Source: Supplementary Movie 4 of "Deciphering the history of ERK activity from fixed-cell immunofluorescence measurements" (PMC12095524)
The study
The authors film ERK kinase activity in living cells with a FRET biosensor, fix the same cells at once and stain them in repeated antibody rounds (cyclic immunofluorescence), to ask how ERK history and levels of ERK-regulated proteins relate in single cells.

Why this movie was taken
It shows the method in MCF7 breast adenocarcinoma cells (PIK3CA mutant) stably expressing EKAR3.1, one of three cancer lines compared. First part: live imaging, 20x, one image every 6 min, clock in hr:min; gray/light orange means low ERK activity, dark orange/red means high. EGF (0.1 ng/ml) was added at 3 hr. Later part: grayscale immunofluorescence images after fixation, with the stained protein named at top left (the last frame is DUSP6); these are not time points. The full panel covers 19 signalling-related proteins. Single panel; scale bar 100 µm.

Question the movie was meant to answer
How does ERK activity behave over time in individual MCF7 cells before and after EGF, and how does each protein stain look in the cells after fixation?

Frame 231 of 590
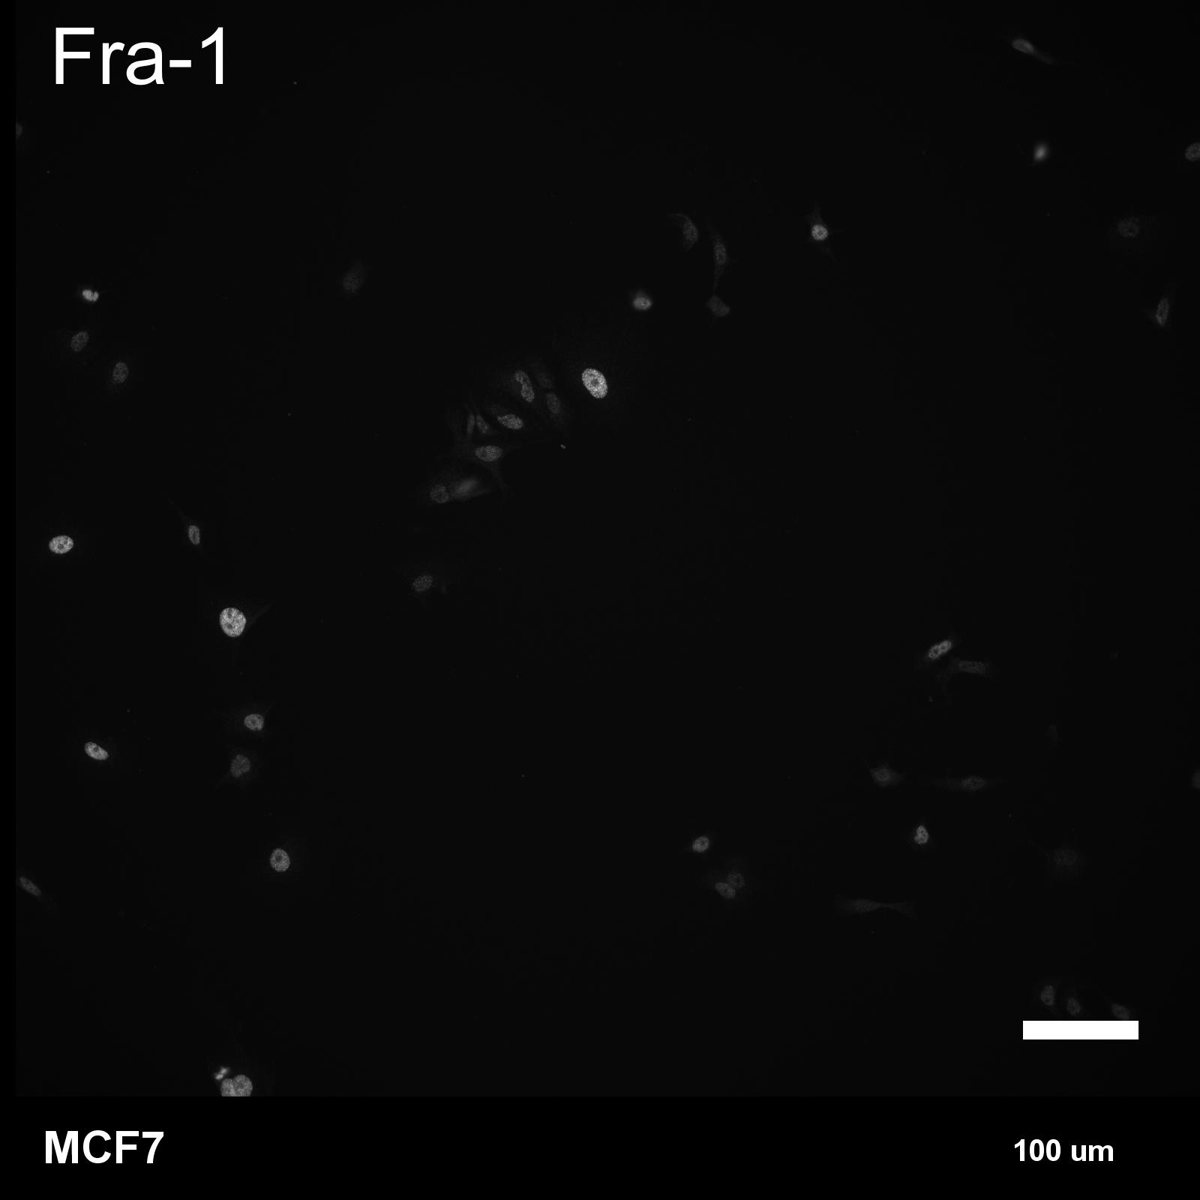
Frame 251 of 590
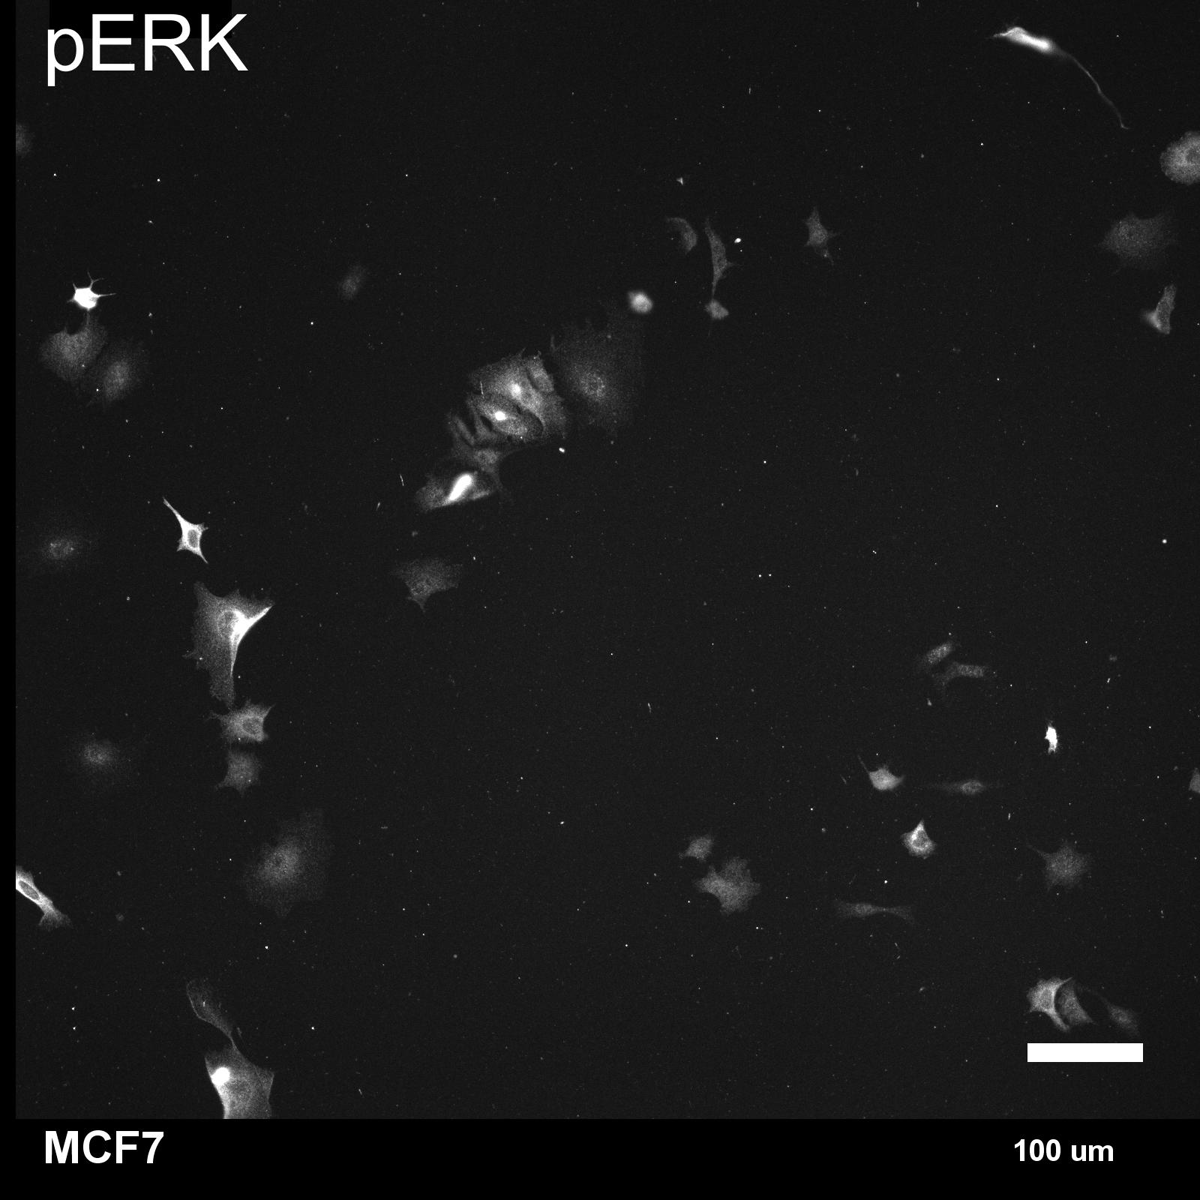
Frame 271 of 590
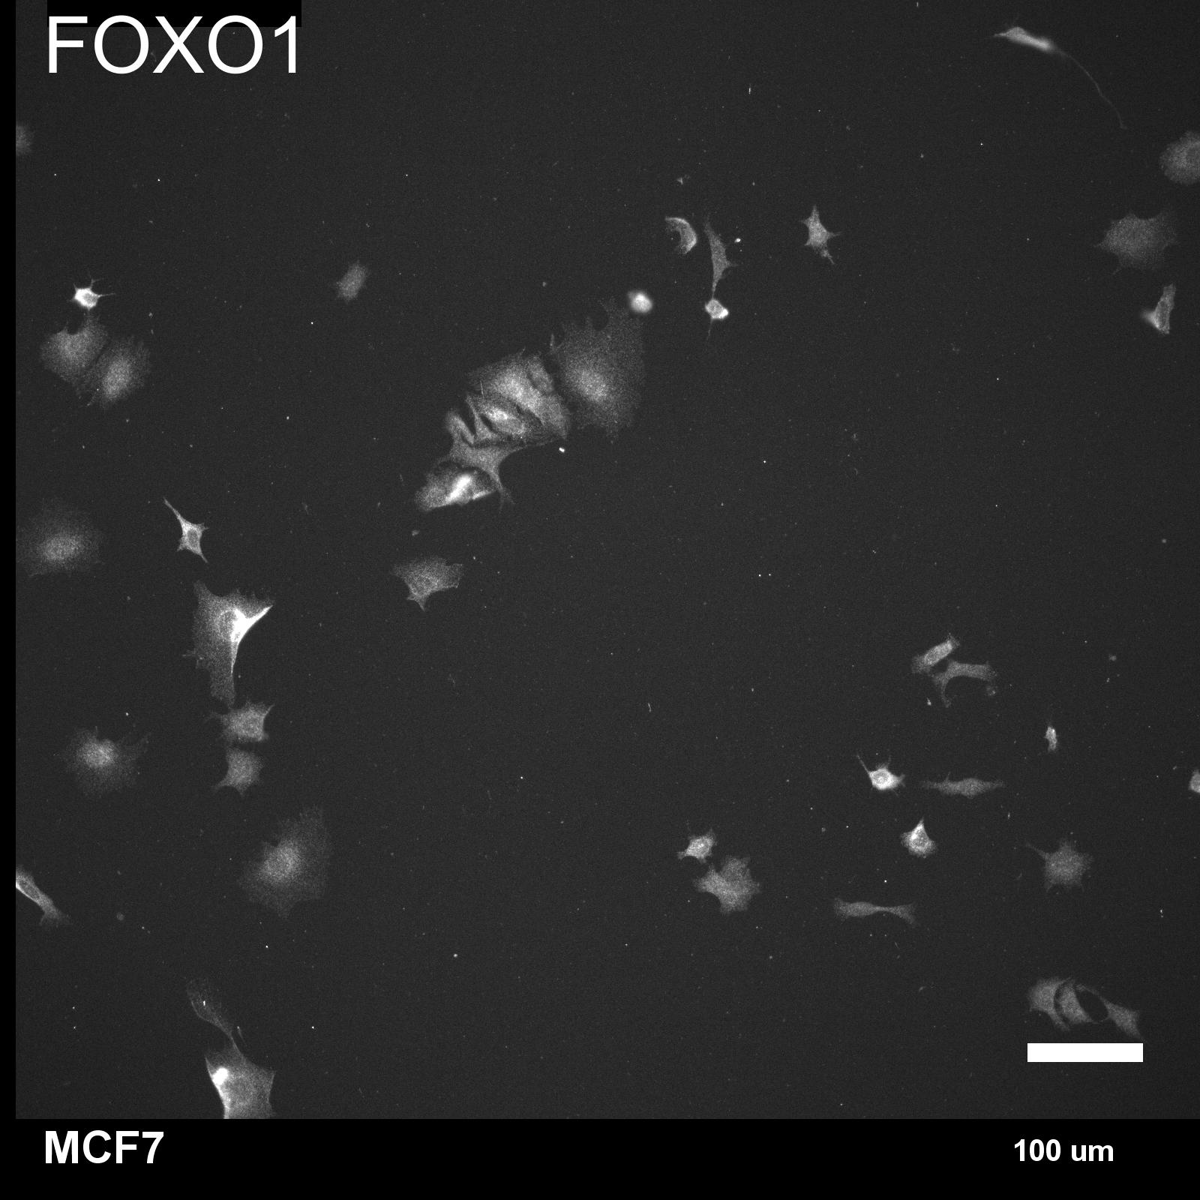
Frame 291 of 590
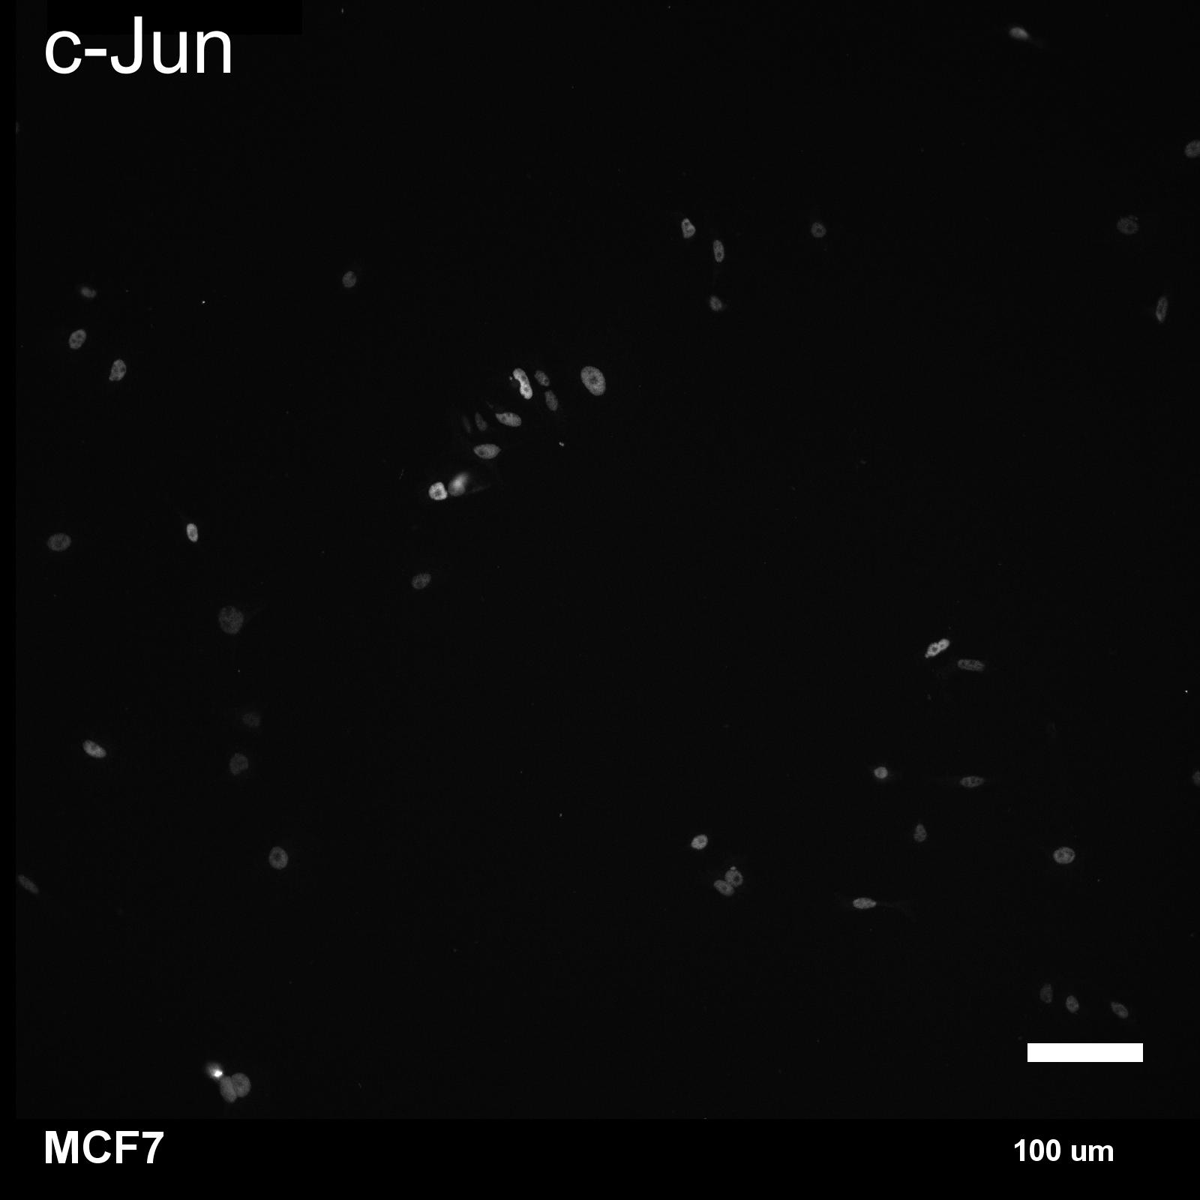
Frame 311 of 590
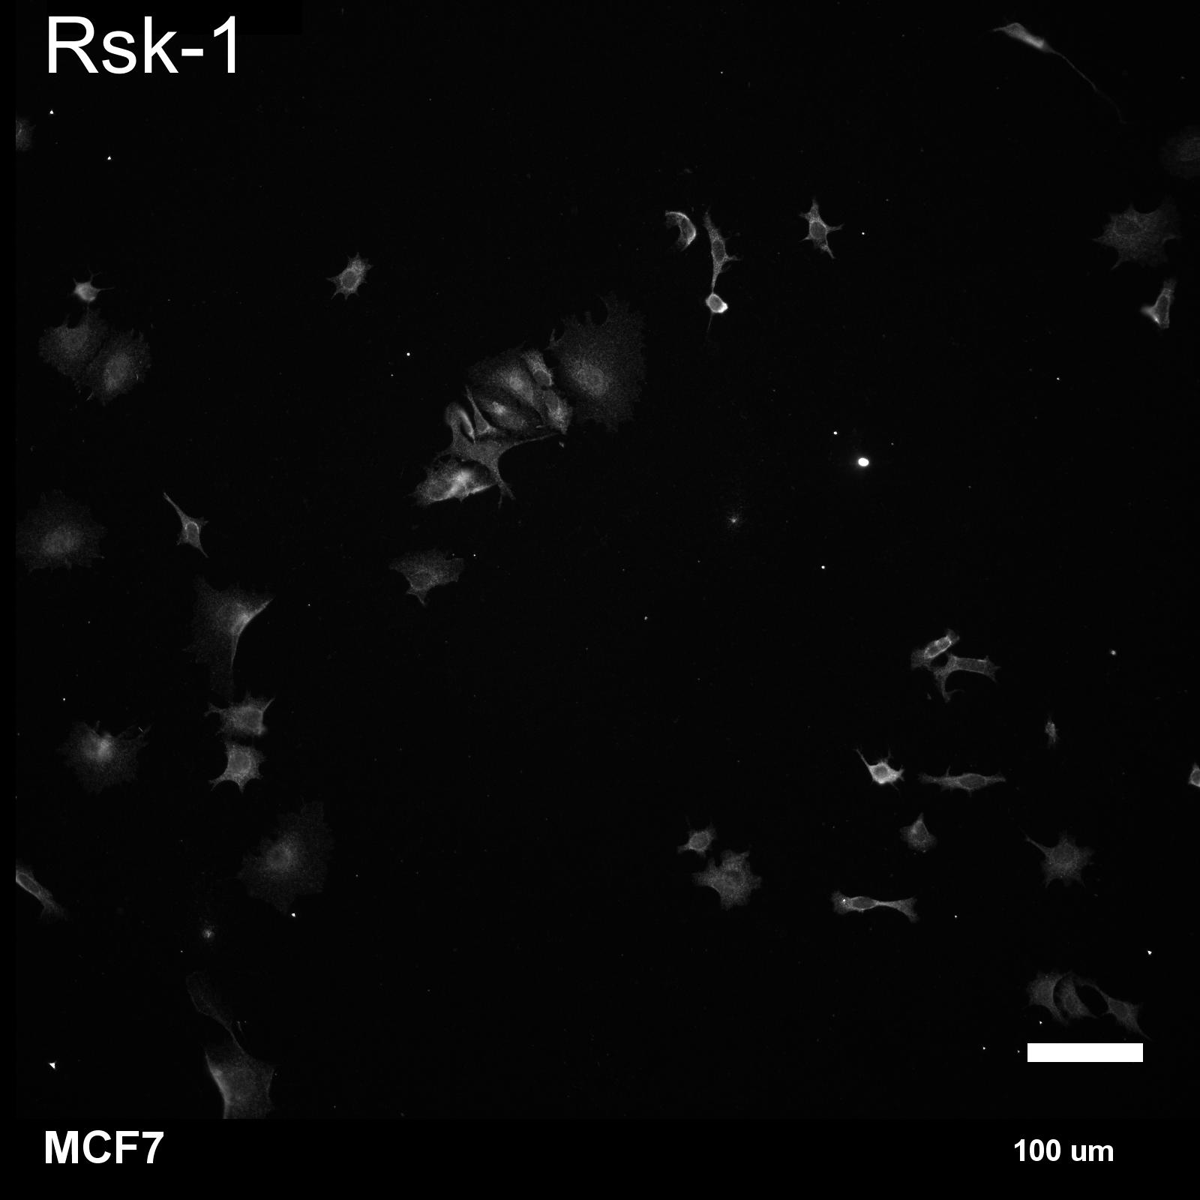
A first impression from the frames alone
Fixed cells appear to split into a spread, Fra-1-high, pRb-low state and a compact, Fra-1-low, pRb-high state. Seen: the strongest Fra-1 nuclei are mostly in the left-hand cells and in the spread cell beside the cluster. These same nuclei are near background for pRb. The intense pRb nuclei lie in the cluster and among compact or process-bearing right-hand cells, where Fra-1 is weak. The contrast also holds side by side at the cluster edge, so a field-wide staining gradient does not explain all of it. Known: Fra-1 is linked to ERK integration and mesenchymal-like states, and pRb marks cell-cycle commitment. Inference: this may be a division between a spread, non-cycling state and a cycling state, rather than only a difference in ERK timing. The earlier notes treated these cells one at a time.

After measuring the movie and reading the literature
Strong Fra-1 cells lack pRb, but few remain
In one stained field of breast cancer cells, all 7 nuclei richest in the protein Fra-1 lack the cell-cycle mark pRb and 5 of the 7 are broadly spread, but half of the 40 measured cells are low for both proteins and the pattern does not survive a test that allows for where cells sit in the field.

Does this field of MCF7 cells divide into a spread, Fra-1-rich, non-cycling state and a compact, cycling one? The test that matters most came out against it. When pRb is shuffled only within the left and right parts of the field, neither the correlation (p=0.10) nor the emptiness of the high-Fra-1/pRb-bright corner (p=0.29) is unusual. A second MCF7 well, the other needed test, is not available.

The contrast the reader saw is nonetheless there. Of 40 usable nuclei, 13 are pRb-bright and 27 dim. All 7 nuclei richest in Fra-1 are dim, as are all 8 widely spread cells, against 13 bright among the remaining 33 or 32. High Fra-1 and spreading go together: 5 of 7 rich nuclei are in spread cells, against 3 of 33 others. So Fra-1 is not independent of cell shape.

But the largest group, 20 of 40, is low for both. Nineteen of 32 compact cells are pRb-dim, 3 of 8 spread cells have little Fra-1, and 2 of 7 Fra-1-rich cells are compact. Fra-1 and cell area are graded rather than two-peaked. The correlation of -0.37 has a bootstrap interval touching zero, and allowing for position, area or Hoechst brightness leaves -0.24 to -0.29, none significant. Against my reading, the negative sign persists in the 32 compact cells, in the 17 cells matched to live nuclei, and in the right part alone.

The field is thinned. The last live frame has 163 coloured nuclei; only 15 of 43 fixed nuclei coincide with one, far above chance, so the field is the same but most filmed cells are gone. Seven of 8 spread cells have no matched live nucleus, so their ERK history cannot be read. In 17 tracked cells late ERK colour leans with Fra-1, short of significance. The mesenchymal idea is contradicted: outside the cluster E-cadherin is lower in pRb-bright cells.

The three other lines show weak positive Fra-1/pRb relations. They cannot refute an MCF7-specific effect.

The paper already reports poor Fra-1/pRb correlation in MCF7, and flat arrested MCF7 cells are known from p14ARF-driven senescence. What remains new is only the link to spreading in seven cells. Cause, cell-cycle exit and identity are untested. The decisive check is the authors' own MCF7 table: Fra-1 against pRb and cell area in every well, with position and retention recorded.

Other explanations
1. Position or staining gradient as the main cause (25%). For: Fra-1 v x -0.53; 0 of 11 left cells pRb-bright; stratified p=0.10-0.29. Against: right part alone -0.38, and the cluster edge side by side.
2. Survivor sampling or mixed cells (contributes, 60%; sole cause, 15%). For: 163 coloured nuclei in the last live frame (151 within the fixed crop), but only 15 of 43 fixed nuclei lie within 7 px of one at zero shift (shifted controls mean 1, max 5). 7 of 8 spread cells and 5 of 7 high-Fra-1 cells have no matched live nucleus. Perinuclear E-cadherin is 30 in unmatched v 62 in matched cells (p=0.009). Against: Fra-1 (p=0.60), pRb (p=0.12), spread status (p=0.11) do not differ significantly by match; the relation is stronger in matched cells (-0.54) than unmatched (-0.16). Carry-over of another line is untested.
3. Flat-cell optics (contributes, 30%). For: pRb tracks Hoechst brightness (0.68), and allowing for it removes the area/pRb relation (-0.11). Against: Hoechst also rises with real cell-cycle stage; bright and dim pRb differ about tenfold.
4. ERK timing (contributes, 35%). 17 tracked cells: redder last-hour overlay with higher Fra-1 (0.47, p=0.054) and lower pRb (-0.45, p=0.07); over the whole track 0.36 (p=0.16) and -0.45 (p=0.07). Egr-1, which should track recent ERK, shows no relation (0.23, p=0.38), so this readout is weakly validated.
5. Mesenchymal-like Fra-1 state (5%). Against: in 30 cells outside the cluster E-cadherin is lower in pRb-bright cells (8.5 v 30, p=0.009) and tends to rise with Fra-1 (0.33, p=0.08).
6. Two-state division as proposed (10%).

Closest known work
Nearest opened: PMC12095524 (source): same cells; reports poor Fra-1/pRb correlation in MCF7 and Fra-1 varying in cycling and non-cycling cells. Left as new: only that 5 of the 7 highest-Fra-1 cells, and 0 of the 13 pRb-bright ones, are broadly spread, in one field.
PMC3408480 (passages opened): p14ARF gives large flat arrested MCF7 cells through p53-p21-Rb. Same: flat, non-cycling MCF7. Differs: induced senescence; no Fra-1 in the passages read.
PMC10571788 (passages opened): 2-3-fold FRA1 overexpression in CGL1 cells lowers adhesion, promotes G1 exit, leaves shape unchanged; against Fra-1 itself causing spreading or arrest, in another cell type.
PMC6188139 (passages opened): cell lines with high Fra-1 in starvation proliferate more; opposite sign, across lines.
PMC10179602 (abstract only): FRA-1 in EMT, review.
PMC13656306 (abstract only): AP-1 states vary among single melanoma cells.

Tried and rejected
Different-field splice: suspected because live and fixed patterns look unlike; rejected by nucleus matching at zero shift. Nuclear area as the correlate: no clear relation with Fra-1 (0.23, p=0.15) or pRb (0.04). Full independence of Fra-1 from cell shape: rejected by 5 of 7 v 3 of 33. Position gradient: weakened but not excluded. Nuclei 3 and 11 removed as probably detached. Checks crashed and a check returned nothing; rerun as 10, 33 and 38. Display ranges appear to differ between movies, so absolute intensities were not compared across lines.

